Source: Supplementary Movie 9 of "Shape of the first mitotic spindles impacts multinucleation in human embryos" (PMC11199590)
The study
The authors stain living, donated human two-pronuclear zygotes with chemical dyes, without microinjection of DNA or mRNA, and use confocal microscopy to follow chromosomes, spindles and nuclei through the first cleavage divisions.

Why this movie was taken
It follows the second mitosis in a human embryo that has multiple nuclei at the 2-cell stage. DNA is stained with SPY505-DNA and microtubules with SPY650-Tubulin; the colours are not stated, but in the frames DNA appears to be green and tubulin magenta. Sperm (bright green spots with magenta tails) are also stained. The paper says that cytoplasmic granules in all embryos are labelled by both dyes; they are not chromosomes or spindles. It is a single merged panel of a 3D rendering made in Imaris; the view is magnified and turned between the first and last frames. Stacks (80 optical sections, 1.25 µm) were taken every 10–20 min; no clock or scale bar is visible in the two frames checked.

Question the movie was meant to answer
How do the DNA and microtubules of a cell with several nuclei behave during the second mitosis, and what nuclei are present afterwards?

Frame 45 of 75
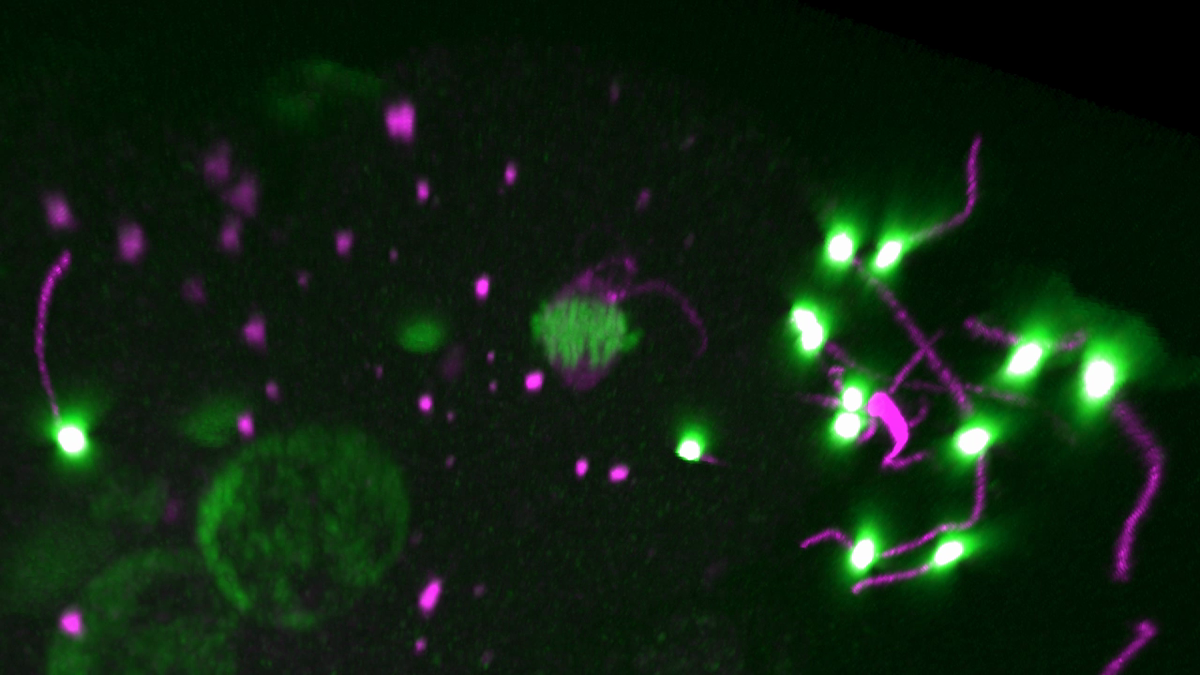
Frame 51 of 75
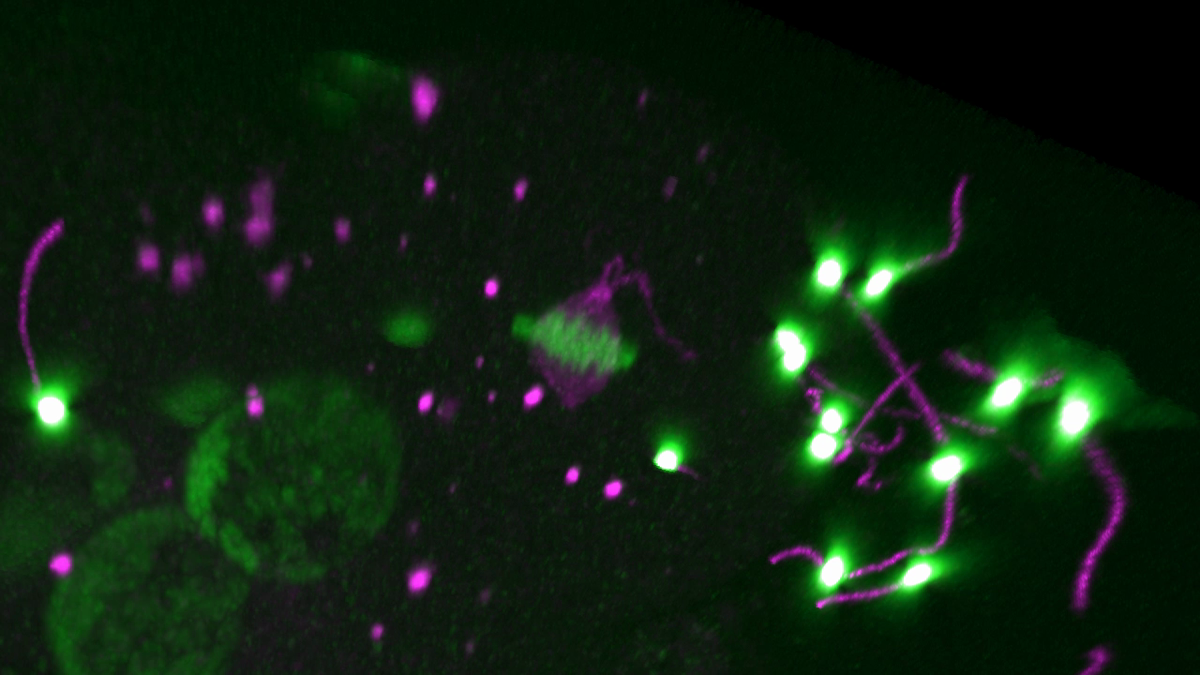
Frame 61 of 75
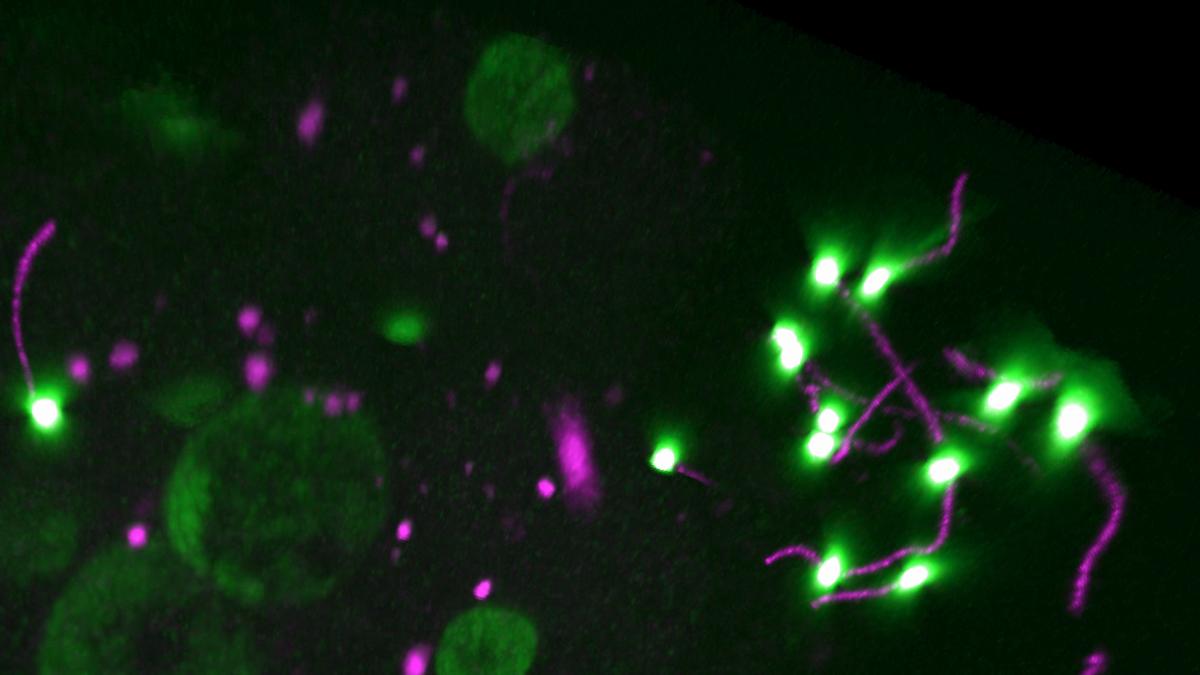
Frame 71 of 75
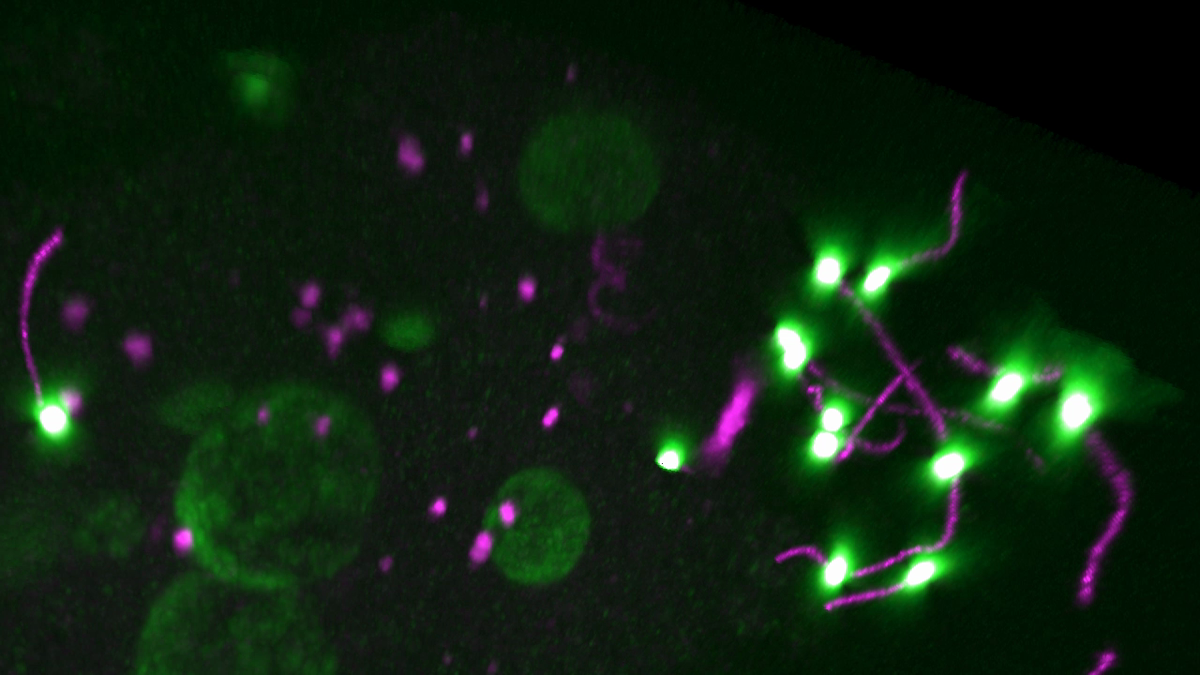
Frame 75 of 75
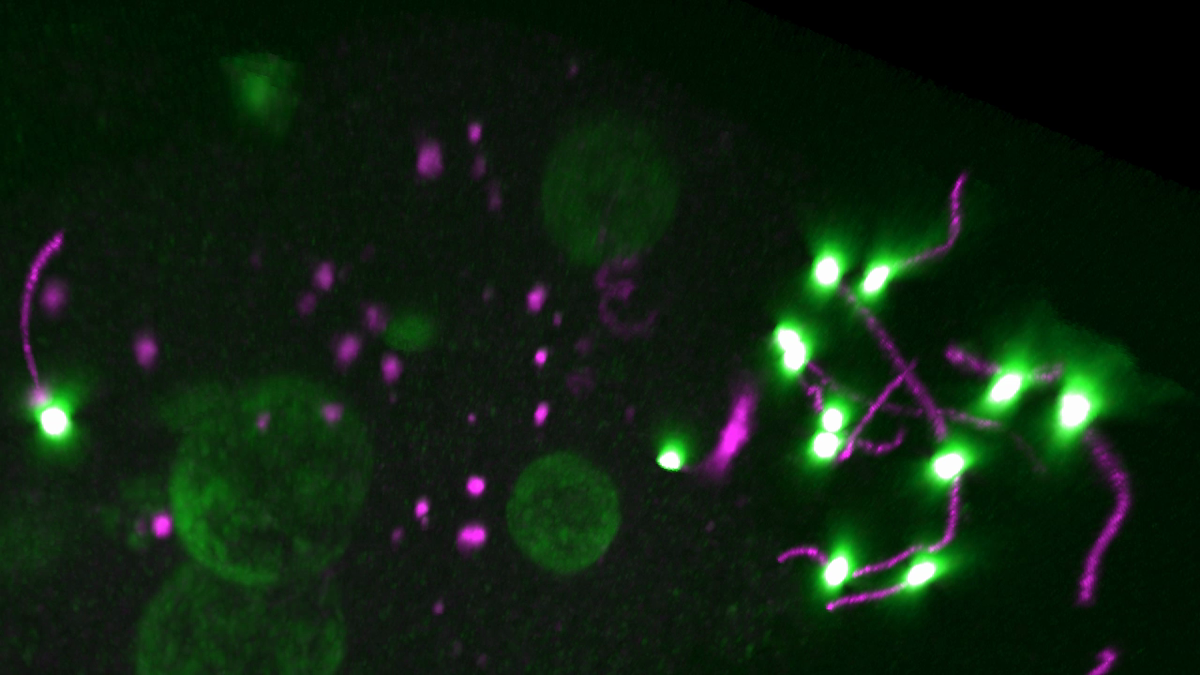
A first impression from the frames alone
The presumed sperm tail ends on the cleavage-plane side of its nucleus and changes from an open arch to tight coils. Seen: at frame 51 the tubulin filament loops from near the upper spindle pole and arches down beside the chromosomes. By frames 60-64 most of it emerges from the side of the nucleus facing the other daughter. By frames 68-75 it forms several loops between that nucleus and the cleavage plane. Inference: if its base is still tied to a centriole, that centrosome may have moved around the nucleus after mitosis. Alternatively the tail trailed passively and then recoiled, or its tether was released. The coiling suggests that stretch during mitosis was relieved, or that the axoneme is bending or loosening in the cytoplasm.

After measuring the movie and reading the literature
Sperm tail swings around its daughter nucleus
In one human embryo's second division, the fertilising sperm's tail swings from the outer to the inner side of one daughter nucleus while that nucleus's long axis swings by about a quarter turn, and the tail then folds up between the nucleus and the division plane.

The tests that would prove the cause could not be run: the centriole is unlabelled, the movie is a 2D rendering, and no mark inside the nucleus was followed. What follows is one daughter cell in one embryo.

The first reader saw the presumed sperm tail move from the polar side to the cleavage-plane side of its nucleus and become coiled. That is there. The filament is attached near the upper spindle pole through metaphase, lies beside the chromosomes in anaphase, and ends below the upper nucleus. Outside sperm barely move from frame 52, so the view is steady. The authors' arrowheads mark it as the sperm tail.

The long axis of the upper chromatin swings about 90 degrees clockwise between frames 56 and 59, roughly 30 minutes. The hand-picked junction of tail and chromatin swings from 65 to 140 degrees over those frames. A nucleus turning with the tail base held near it is the simplest account, but not a proven one. The base had already slipped off the plate's normal by some 50 degrees at frames 53-56, and afterwards its relative angle falls from 74 to 47 degrees, so they are not rigidly locked. A swelling nucleus that merely lengthens along its path would also look like a turning one; then a centrosome moving along the nuclear surface, the reader's idea, would fit as well. A tail simply left behind is less likely, since its proximal end stays at the projected chromatin edge over about 170 pixels of travel. In bovine zygotes an axoneme-attached centriole lies at the spindle pole, which makes a centriolar tether plausible here.

The coiling is a matter of degree. A hairpin exists at the pole already at frames 51-55. Visible path over extent is 1.4-1.7 up to frame 63 and 2.1-2.6 at frames 71 and 75, when the nucleus has drifted back toward the plane. Slack could explain it; recoil, bending or loosening was not tested because length was not reliably measured.

Of five other movies, one supports a move to the inner side (Movie 1), one speaks against it (Movie 8) and three are uninformative. None shows second mitosis, and coiling repeats in none.

The paper prints both end points in Fig. 5h without comment; a reviewer's request for tail behaviour in second mitosis got no answer about the tail. Centrosome movement toward the bridge is known in zebrafish embryos and human cells (abstract openings only). What remains new is the live path of a sperm-tail base after a second human division. Raw stacks with 3D tracing, and centrin staining, would decide.

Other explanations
1. Centrosome migrates along the nuclear surface toward the bridge. For: early slide from 22 to 74 deg relative to the plate at f53-56; final place faces the cleavage plane; known elsewhere. Against: no further advance relative to the plate at f57-60, but this relies on the axis swing being rotation. If it is only shape change, this rival fits the whole 34 to 147 deg swing. 30%.
2. Detached tail trailing passively as the nucleus outruns it. For: the distal tail trails straight toward the plane at f56-60. Against: the proximal end keeps contact with the projected chromatin edge; contact in depth is untested. 15%.
3. Projection or camera only. Against: stable outside sperm. Depth position of the base is unknown, especially f61-65 where it overlaps the rim. 5%.
4. Active bending or loosening of the axoneme as the cause of coils: not testable at 10 min intervals; length and width changes were not reliably measurable.
5. Filament not the sperm tail or outside the cell: authors label it sperm tail and it follows the pole through mitosis. Very unlikely.

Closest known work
Nearest opened: PMC5992222. Axoneme-attached distal centriole recruits centrosome material and lies at a spindle pole in bovine zygotes; it also cites association of the human sperm axoneme with one pole. Same: tail-pole attachment. Left over: the live path of the tail base after the second mitosis, which the passages read do not cover.
Not opened (abstract openings only): PMC8933627, in zebrafish embryo and human cells the oldest centrosome moves toward the cytokinetic bridge; same direction of movement, no tail, Rab11-dependent. PMC2893098, centriole movements during cytokinesis in epithelial cells, discussing migration to the bridge. PMC6959978, telophase correction of division orientation in epidermis. PMC8563290, bovine zygote spindles and paternal centrosomes. PMC10177215, in cattle the sperm proximal centriole disappears by the end of first cleavage.
Searches on sperm-tail fate returned nothing closer.

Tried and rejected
Camera turn as the cause: rejected. True shortening of the tail: not measurable; traced length 162-243 px without a trend. A general move to the inner side: not supported, 1 for and 1 against in 5 movies. Opposite turning of the lower nucleus: hinted at (about -16, -50, -54 deg at f56-58) but too round to trust. Flow from granules: too few to measure. Constant angle between base and plate, as strict co-rotation needs: not met (22-74 deg).

